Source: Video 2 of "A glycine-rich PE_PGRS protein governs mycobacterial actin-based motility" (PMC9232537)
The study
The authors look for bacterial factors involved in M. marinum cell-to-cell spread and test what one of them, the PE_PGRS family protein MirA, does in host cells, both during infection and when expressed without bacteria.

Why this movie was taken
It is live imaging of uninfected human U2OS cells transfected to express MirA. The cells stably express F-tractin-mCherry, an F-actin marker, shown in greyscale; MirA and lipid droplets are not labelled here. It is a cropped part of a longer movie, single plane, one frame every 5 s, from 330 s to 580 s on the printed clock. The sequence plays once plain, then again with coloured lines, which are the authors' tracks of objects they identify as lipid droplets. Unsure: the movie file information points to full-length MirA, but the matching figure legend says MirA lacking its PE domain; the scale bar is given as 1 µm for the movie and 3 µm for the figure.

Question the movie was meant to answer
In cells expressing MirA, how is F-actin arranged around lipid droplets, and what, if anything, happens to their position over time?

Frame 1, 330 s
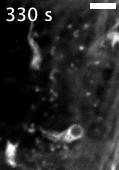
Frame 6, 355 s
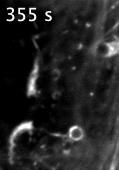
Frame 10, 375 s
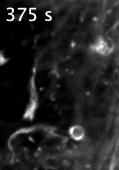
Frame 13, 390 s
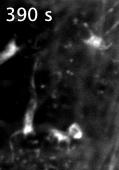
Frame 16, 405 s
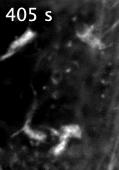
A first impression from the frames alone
Two motility modes in one cytoplasm: wide-shelled droplets pulse, narrow-tailed droplets mostly run steadily. Seen: the two droplets that repeatedly close and open shells have clearly resolved wide rings, while the arc and straight tails have fronts only about two-thirds as wide and never show a closed ring in this field. The narrow pair keeps a nearly constant pace for long stretches, although the straight-tail droplet stalls once at the hub. Known: in reconstituted actin-driven beads, size and activator density can switch motion between continuous and saltatory. Inference: droplet size, or MirA density that depends on size, may set the mode. All droplets share one cytoplasm, so bulk actin conditions are a less likely cause.

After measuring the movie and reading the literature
Two wide droplets stop and start; narrow ones glide
In one cell making the bacterial protein MirA, the two widest of six measured actin-propelled objects (taken by the authors to be fat droplets) repeatedly stopped inside an actin shell and broke out again while four narrower ones moved on about twice as fast, but the two largest stained droplets in a second cell did not do this, so size is not shown to be the cause.

Actin can push a particle smoothly or in bursts: a shell grows around it, cracks, the particle shoots out, slows, and a new shell forms. The question is whether both happen side by side among MirA-driven droplets, sorted by size.

First, what counts against a size rule. In the authors' lipid-stained Movie 3, a different cell, the two largest droplets (about 2 um) keep comets for all 135 s, and among 18 droplets diameter predicts neither enclosure nor motion. That movie is short and most droplets in it do not run, so it does not refute the idea, but it does not repeat the finding either. Labelling lipid and MirA on the pulsing droplets is the needed test and cannot be done here.

What is seen in the original cell is clear. The movie is an exact rotated crop of Movie 1, so each droplet can be followed for 10 minutes. Both wide droplets, with tails 1.5-1.6 um across, have median speeds of 3.3 and 3.7 um/min, speed variation of 67% and 50%, and are nearly stopped 46% and 35% of the time. All four measured narrow comets, about 1.0-1.1 um, travel at 7.5-9.1 um/min with 14-30% variation and 0-3% stopped. One narrow track was cut at 375 s, where it is lost in stress fibres; uncut, its variation is 49%. Absolute values assume the 3 um bar. The initially enclosed droplet is ringed near 5-65, 180-200 and 335-390 s and between these runs with an open comet at 5-6 um/min. The other wide droplet closes about five times, but there the link between ring and slowing is weak. No fixed period is established. The absence of shells on narrow droplets rests on eye inspection, because the automatic score also fires on some of their frames.

Why the modes differ is untested. Size, MirA density and place in the cell all remain. A 1 um MirA bead alternates actin-covered stalls with fast tailed runs, and the paper plots 1 um beads as slower than 0.5 um beads; both fit a size effect, neither shows one on mode.

In the passages read, the paper calls the motion sustained and does not mention pulsing; its speed data were limited to droplets of bacterial width. Its Supplementary Information remains unread. The mechanism is known: PMC2738636 describes smooth and pulsatile motion as one shell-breaking process. What is left as new is the coexistence of both in one living cell, sorted by width in six objects.

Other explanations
1. MirA or N-WASP density or patchiness independent of size, about 30%. For: Movie 3 exceptions. Neither for nor against here: MirA is unlabelled in every movie.
2. Local environment, about 20%. For: second wide droplet stays beside stress fibres almost 10 min; the enclosed one slows at the nuclear edge and hub. Against: the enclosed one is ringed on dark background at 5-65 and 180-200 s, away from the hub; narrow ones cross the same places without lasting shells.
3. Geometry or resolution, about 10%: narrow shells too small to resolve, or rings that are comets seen end-on, in a single plane. Against: faint rings of about 8-10 px (by eye) are resolved on small static objects, and the difference in pausing does not need ring resolution.
4. Tracking artefact, below 5%: errors of a few px cannot make a twofold speed difference; montages agree.
Bulk actin supply is unlikely, since both modes coexist in the same frames (inference).

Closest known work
PMC2738636 (opened by keyword) is the nearest: ActA beads and simulation, smooth versus pulsatile motion, pulsatile motion as repeated shell breaking with quasi-symmetric shells re-forming as the bead slows. Same: shell, break-out, slowing, new shell. Differs: in vitro beads with network linking varied. Its criteria are velocity varying <25% (smooth) and >100% (pulsatile) of the mean; my CVs (0.14-0.30 and 0.50-0.67) are a different measure and do not map cleanly on to these. It notes that motile vesicles may pulse by friction instead.
PMC9232537 (source, opened): as above.
PMC532387, PMC3486854, PMC10152149 (search abstracts only): nano-saltation and bead propulsion.
Earlier size- and density-dependent saltatory bead work and oil-drop propulsion are recalled leads, not opened; searches 32-38 did not return them. Left as new: only the coexistence of both behaviours on organelle-like objects in one living cell, sorted by width in 6 objects.

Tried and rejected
First ring score fired on stress fibres and missed evident rings; replaced by a stricter dark-background score, which still has false positives in 6-18% of narrow-droplet frames. Main-movie dot tracker stuck on the enclosed droplet's line after 405 s and skipped on the red line, so its CVs (1.89, 0.47) are not used; replaced by the Movie 1 tracker, checked by montage. A track that followed a different green droplet was restarted. Cyan, and the late part of 'yel', were dropped because they end in stress fibres. A shared pulsing period was not found. Movie 3 did not support a size rule.

